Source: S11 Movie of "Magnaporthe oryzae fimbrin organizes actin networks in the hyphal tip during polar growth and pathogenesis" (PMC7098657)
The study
The authors use live-cell confocal imaging (Zeiss LSM880 with Airyscan detector) to follow actin and associated proteins in growing hyphae, and test the role of MoFim1, the fungus's single fimbrin (a protein family that cross-links actin filaments), by comparing wild type with a MoFim1 knockout.

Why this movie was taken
It is one of a set in which GFP-tagged proteins linked to secretion are filmed in both strains. Here the tag is on the septin Sep3 (described as an actin scaffold protein), expressed from its own promoter; the authors use it to label the Spitzenkörper, the organizing center for hyphal growth. Green is Sep3-GFP. Two panels: top, wild type (WT); bottom, the knockout mutant (Mofim1). Vegetative hyphae (mycelia) are filmed. There are 31 frames; the printed clock (min:s) runs from 0 to 04:53.6, so about 9.8 s per frame if evenly spaced. Scale bar 5 µm.

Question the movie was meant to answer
Where is Sep3-GFP in the hypha over time, and does its distribution or the behavior of the hypha differ between wild type and the mutant?

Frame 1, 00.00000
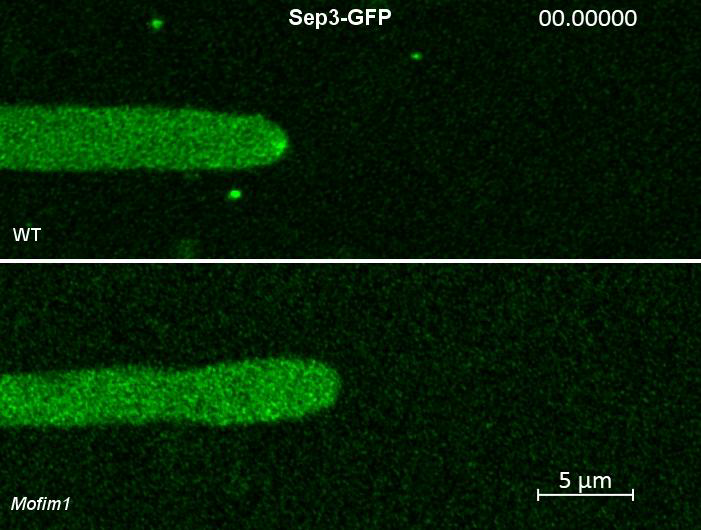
A hypha of *M. oryzae* is a walled tube that lengthens only at its tip. In filamentous fungi generally, secretory vesicles carrying membrane and wall-building enzymes travel forward, collect in the Spitzenkörper just behind the apex, and move along actin to fuse with the apical membrane, while turgor pushes the soft new wall outward. Fimbrin cross-links actin filaments, in other fungi mostly in endocytic patches behind the tip and in some bundles. Losing MoFim1 could therefore loosen the actin that holds the growth center in place. Septins such as Sep3 assemble into filaments that scaffold actin and membrane; here Sep3-GFP serves as the Spitzenkörper label.

At the start, the wild-type hypha is polarized: Sep3-GFP forms a small bright focus against the extreme apex of a tapered tip, above a large pool spread through the cytoplasm, which is probably unassembled septin. The mutant also makes Sep3 and fills its cytoplasm with it, but shows no clear apical focus. Its tip is blunter and its flank gently uneven, as if the direction or rate of growth had varied earlier. One optical plane could miss a focus, and one frame cannot show whether either tip is growing.

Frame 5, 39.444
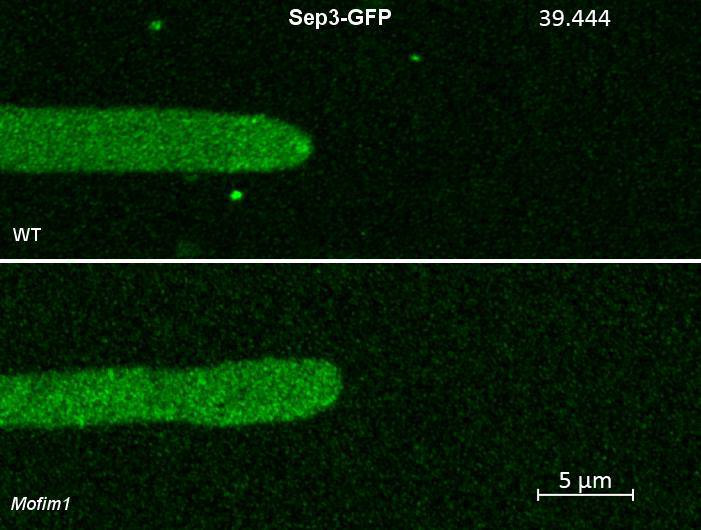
The wild-type hypha is growing and carries its growth center with it. Its tip advances about 1.3 µm in 39 s, roughly 2 µm/min, in nearly equal steps, so wall and membrane are being added continuously rather than in bursts. The Sep3-GFP focus stays at the leading apex throughout. To keep its place it must be moved forward or continually rebuilt as the old apex becomes flank, probably by fresh septin exchanging from the cytoplasmic pool. The focus is weaker from about 20 s and by the end sits as a small spot just inside the apex; growth does not slow, so this may be turnover or a slight shift out of the focal plane.

The mutant tip barely moves, about 0.1 µm at most, and still shows no Sep3 focus. Losing MoFim1 may prevent a stable growth center, but a hypha paused for any reason could also lack one, so cause and effect remain open.

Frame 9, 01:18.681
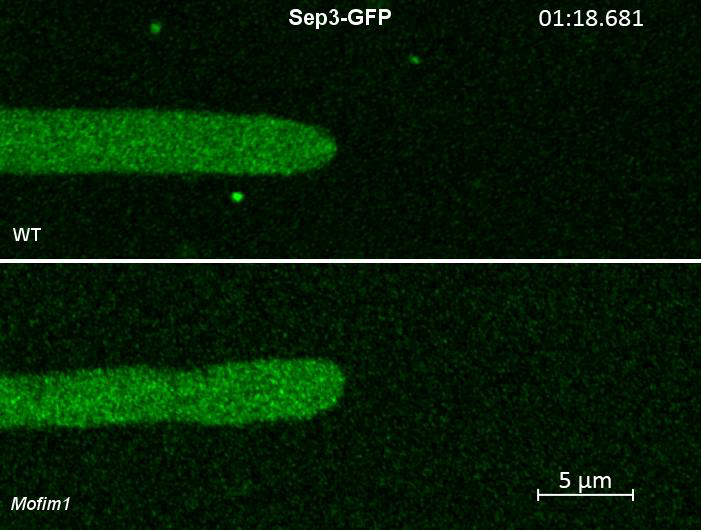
The wild-type hypha keeps extending at the same pace, adding about 1.2 µm in 39 s in even steps, and it stays tapered and straight. Wall and membrane delivery therefore remains continuous and aimed at the apex. Meanwhile the Sep3-GFP focus fades: a faint spot can still be picked out just inside the apex for most of the interval, but by the end it hardly stands out from the cytoplasmic pool. Because growth neither slows nor turns, the growth center is probably still working. Either little Sep3 needs to be concentrated there at any moment, or the focus has dimmed through bleaching or slipped out of the optical plane.

Sep3 also lines both flanks weakly, strongest about 2 to 5 µm behind the apex, and this zone moves forward with the tip. It may be a loose septin collar on the subapical cortex, although the tapered shape of the tip could contribute to it.

The mutant creeps forward by about 0.2 µm, mostly on one shoulder of its blunt dome, so it looks slow rather than arrested. Its Sep3 remains diffuse. With the wild-type focus now so weak, the clearer difference between these two hyphae is growth rate and tip shape.

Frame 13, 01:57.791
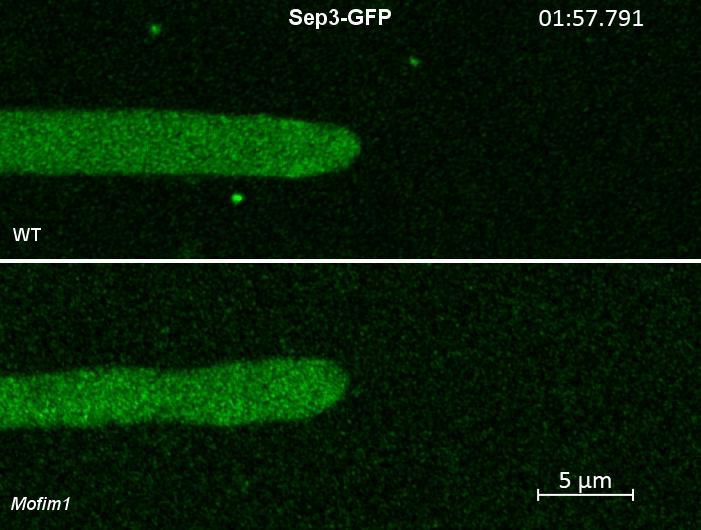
The wild-type hypha keeps its growth center working: its tip gains another 1.2 to 1.3 µm in 39 s, and the average rate is unchanged. Sep3-GFP faintly stands out again as a small spot against the apex about 10 s in, then sinks back toward the level of the cytoplasmic pool. From 01:38 to 01:48 the whole hypha and the particle outside it dim together and the hypha looks thinner, so the optical plane has shifted; the missing spot and the seemingly smaller advance there say little about the cell. By 01:57 the hypha and particle are sharp again, yet the apex still holds no distinct spot. Sep3 may therefore be spread thinly at the apex just then, or its small cluster lies above or below the plane. The apex ends rounder, with a slight shoulder on one flank, perhaps because wall expansion spread a little wider, although the focal shift also affects its outline.

The mutant dome keeps bulging very slowly on the same shoulder, by at most 0.1 to 0.2 µm, and still forms no lasting apical focus. Its abundant diffuse Sep3 suggests that the failure lies in concentrating septin at the tip rather than in septin supply.

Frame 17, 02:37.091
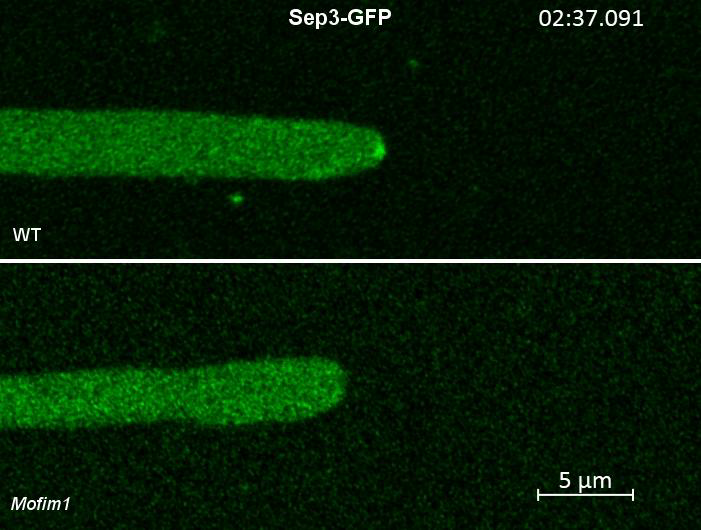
The wild-type hypha regains a strong Sep3 focus at its growing apex without a clear change of speed. Sep3-GFP gathers just inside the tip at about 10 s, weakens over the next 20 s, then by 02:37 forms a compact bright spot against the extreme apex, slightly to one side of the axis. The tip meanwhile gains about 1.4 µm in fairly even steps, so growth does not follow the brightness of the focus. Recovery of the spot shows that bleaching alone did not cause the earlier fading. The optical plane is also moving: the outside particle loses more than a third of its brightness by 02:17 and recovers slightly as the spot returns. Sep3 may be recruited afresh from the cytoplasmic pool, or a small cluster may have come back into the plane; these frames cannot decide. The apex is also more pointed and the slight shoulder has gone, so the broader tip was temporary, perhaps partly a focal effect.

The mutant is not fully paused: averaged over several frames, one shoulder of its dome moves out by roughly 0.1 µm while the opposite shoulder hardly moves. Its Sep3 stays diffuse, so the contrast in Sep3 is clear again, now between a fast tip with a focus and a very slow one without.

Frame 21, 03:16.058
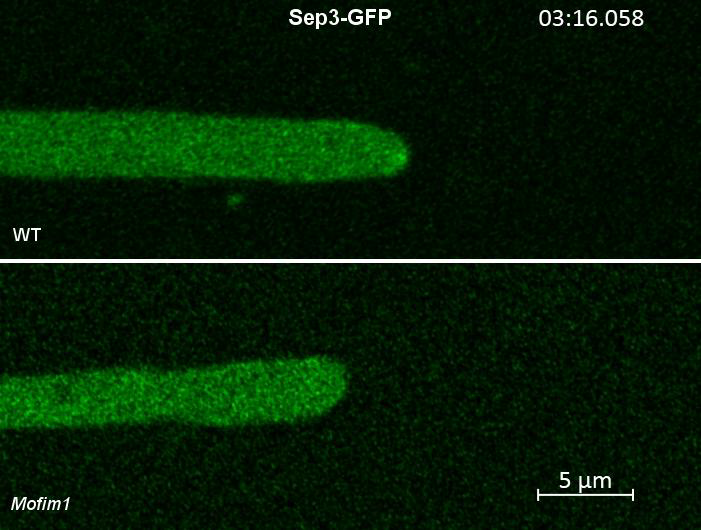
The wild-type hypha keeps growing while its growth center persists at the apex, and its growth axis begins to bend. The tip gains another 1.2 to 1.3 µm in near-even steps, and Sep3-GFP remains concentrated against the leading apex throughout. The focus and tip also move together toward the flank facing the outside particle, by about 0.3 µm, of which about 0.1 µm is a shift of the whole hypha. In other filamentous fungi, Spitzenkörper position has been proposed to predict the site of new tip growth, but after head-on collisions in Candida albicans it did not predict direction [PMC4371639]. The slightly off-axis focus seen at 02:37 fits steering; because spot and tip move together, it does not prove it. From 03:06 the focus looks a little weaker and broader, while the particle fades much more, so part of this loss may be defocus rather than septin leaving.

The mutant dome still expands very slowly on one shoulder, by no more than about 0.1 µm, and its Sep3 stays diffuse. It too grows off its axis, but without a visible focus and far more slowly, which leaves open whether the missing focus causes the poor growth or follows from it.

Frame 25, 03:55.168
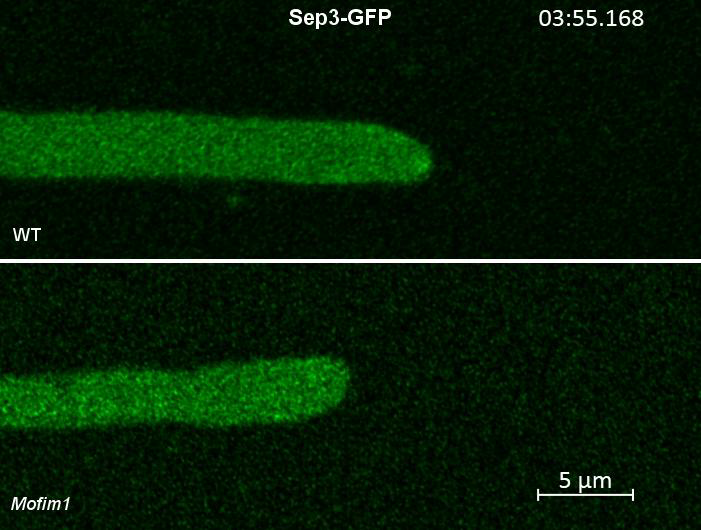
The wild-type hypha keeps turning toward the flank facing the outside particle, with its growth center still leading. The tip advances about 1.2 µm, close to its earlier pace, while its apex shifts sideways another 0.3 µm and the particle hardly moves. The opposite flank now slopes more steeply toward the tip. This sustained bend fits wall delivery aimed off-axis. Sep3-GFP forms a bright off-axis spot just inside the apex at 03:25 and 03:35, then weakens by 03:55 without stopping growth.

Sep3 on the subapical cortex becomes lopsided. The weak lining that earlier ran along both flanks is now strongest on the outer flank of the bend, as a patch about 3 µm behind the apex from 03:25 to 03:45, and faint on the inner flank. The patch stays roughly in place as the tip advances, so it is probably a transient cortical assembly within that zone. In Aspergillus nidulans, core septins form cortical bars, collars and caps near hyphal tips [PMC3963935]. A focal shift could contribute.

The mutant gains at most 0.1 µm, again on one shoulder, with Sep3 still diffuse: its growth remains very slow and off-axis.

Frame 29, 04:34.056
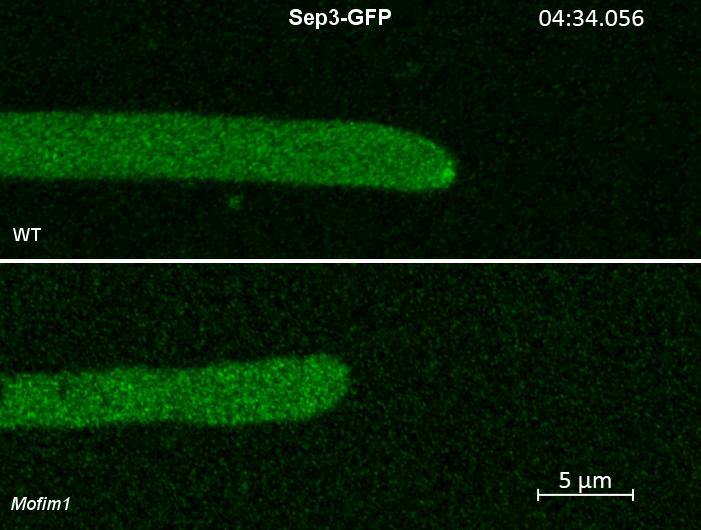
The wild-type hypha turns more sharply while its forward growth holds steady. The tip adds about 1.2 to 1.3 µm, and its apex shifts roughly 0.4 µm toward the flank facing the outside particle. The opposite flank now curves in a long slope while the inner flank stays short, as expected if new wall is delivered off-axis.

Sep3-GFP is weak and broad at first and hardest to see at 04:14, when the particle also vanishes, so defocus explains part of that loss. It then forms a compact bright spot against the off-axis apex at 04:24 and 04:34. The spot is already strong while the particle is still faint, which favors renewed septin clustering, although the two may lie at different depths. The bright patch on the outer flank fades, consistent with a transient assembly or a focal effect, while a weaker subapical lining remains and follows the tip.

The mutant tip moves very little within this interval, though one shoulder of its dome now stands clearly farther out than at the start. Its Sep3 remains diffuse.

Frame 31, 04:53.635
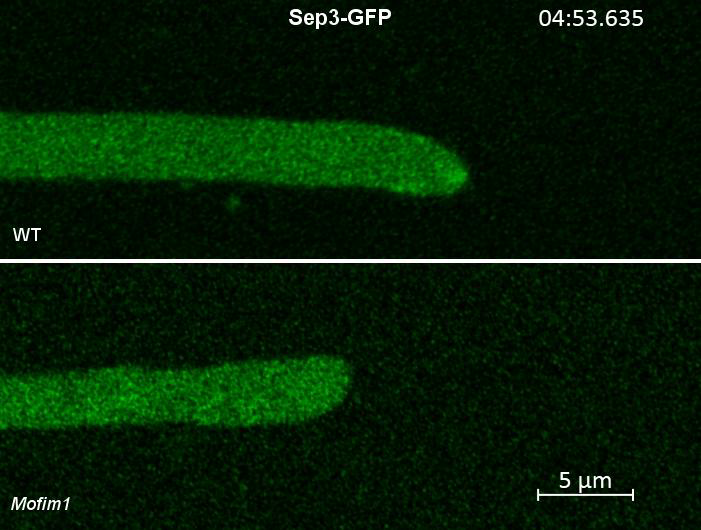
The wild-type hypha keeps growing toward the flank facing the outside particle, with Sep3 still leading. Its tip adds about 0.6 µm in 20 s, the same pace of nearly 2 µm/min as before, and drifts roughly 0.2 µm further sideways. Sep3-GFP stays compact against the off-axis apex at 04:43, then spreads into a broader wedge just inside a more pointed tip, perhaps as a cluster disperses or leaves the focal plane. A faint streak of Sep3 also appears on the inner flank, about 3 to 4 µm behind the apex where the wall bulges slightly. It lies in the same subapical zone as the earlier lining, but one frame cannot establish a new assembly.

The mutant shows no measurable advance in this interval and its Sep3 remains diffuse; its image at 04:43 repeats the previous one, so it adds no evidence.

Across the movie, the wild type grows about 9.3 µm behind a fluctuating apical focus. The mutant adds only about 0.65 µm, slowly and mostly on one shoulder of its dome, without a focus. This fits MoFim1 supporting Spitzenkörper organization and an on-axis tip, but one hypha per strain cannot show whether the focus is lost first or growth slows first.

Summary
A hypha lengthens by adding membrane and wall at its apex. In filamentous fungi generally, the Spitzenkörper gathers secretory vesicles there and actin guides their delivery. In *M. oryzae*, MoFim1 itself is found in cytoplasmic patches, in a subapical collar and at the Spitzenkörper [PMC10803693]. The wild-type hypha grew about 9.3 µm in 04:53, at a nearly steady 1.9 µm/min. Sep3-GFP filled its cytoplasm and repeatedly concentrated at the apex. The focus was clear at 0:00, faint by 01:18, clear again at 02:07, strong at 02:37, weaker by 03:55, compact from 04:24 to 04:43, and a broader wedge at 04:53. Some fading coincided with a shifting optical plane, but recovery of the spot rules out bleaching alone; septin exchange with the cytoplasmic pool is a possible contributor. Sep3 also weakly lined the flanks 2 to 5 µm behind the apex and followed the tip. From about 02:40 the tip bent toward one flank, with the focus at the leading, off-axis apex.

The mutant hypha contained abundant Sep3 but formed no clear focus. It did not stop: one shoulder of its blunt dome moved out by about 0.65 µm, at roughly 0.14 µm/min through most of the movie, while the other shoulder moved much less. MoFim1 probably helps organize actin that supports a growth center, but actin was not imaged here.

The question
The movie answers partly. It clearly shows where Sep3-GFP is in these two hyphae. In wild type it is diffuse in the cytoplasm, with a fluctuating focus at the growing apex, about twice the cytoplasmic level at its best (0:00, 02:37, 04:24 to 04:43), and a weak subapical lining. In the mutant it is diffuse, and even averaging frames reveals no focus above the unevenness of its cytoplasm. Behavior also differs: the wild type extends about 9.3 µm and bends, while the mutant extends at about one-fourteenth of that rate, off its axis, and stays blunt. The movie does not show that losing MoFim1 causes this: there is one hypha per strain and one optical plane, and the mutant may lack a focus because it grows so slowly. Companion movies of the same mutant show other slow, swollen or zigzag hyphae, which supports a real growth defect; some of them grow faster than this one.

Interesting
1. Wild-type growth stays steady while the Sep3 focus fades and returns. Tip growth may need little concentrated Sep3, or Sep3 may cycle through the growth center. Moderately sure of the mismatch, less of its cause because focus drifted. Test: fast z-stacks with a vesicle or exocyst marker, and photobleaching to measure Sep3 exchange.

2. Both tips grow off-axis: the wild type bends from 02:37 with Sep3 at the leading apex, and the mutant pushes out one shoulder with no visible focus. The growth center may steer the wild type, although in *Candida albicans* hyphae its position did not predict growth direction after a collision [PMC4371639]. In the mutant, an unstable or wandering growth site could give the zigzag hyphae seen in companion movies. Confident of both shape changes; unsure whether the wild-type focus shifts before the tip or with it. Test: time focus and tip at higher frame rate across many turns in both strains.

3. Sep3 lines the wild-type cortex weakly 2 to 5 µm behind the apex, moving forward with the tip, and the lining becomes lopsided toward the outer flank during the bend (03:25 to 03:45). It could be a septin collar near the endocytic actin collar, which in *Neurospora crassa* also keeps a constant distance from the tip [PMC3365027]. Moderately sure of the enrichment, less of its meaning: two other tagged proteins in companion movies show some subapical edge signal, so tip shape may contribute. Test: image Sep3 with fimbrin and a plain cytoplasmic GFP in three dimensions in straight and bending hyphae.

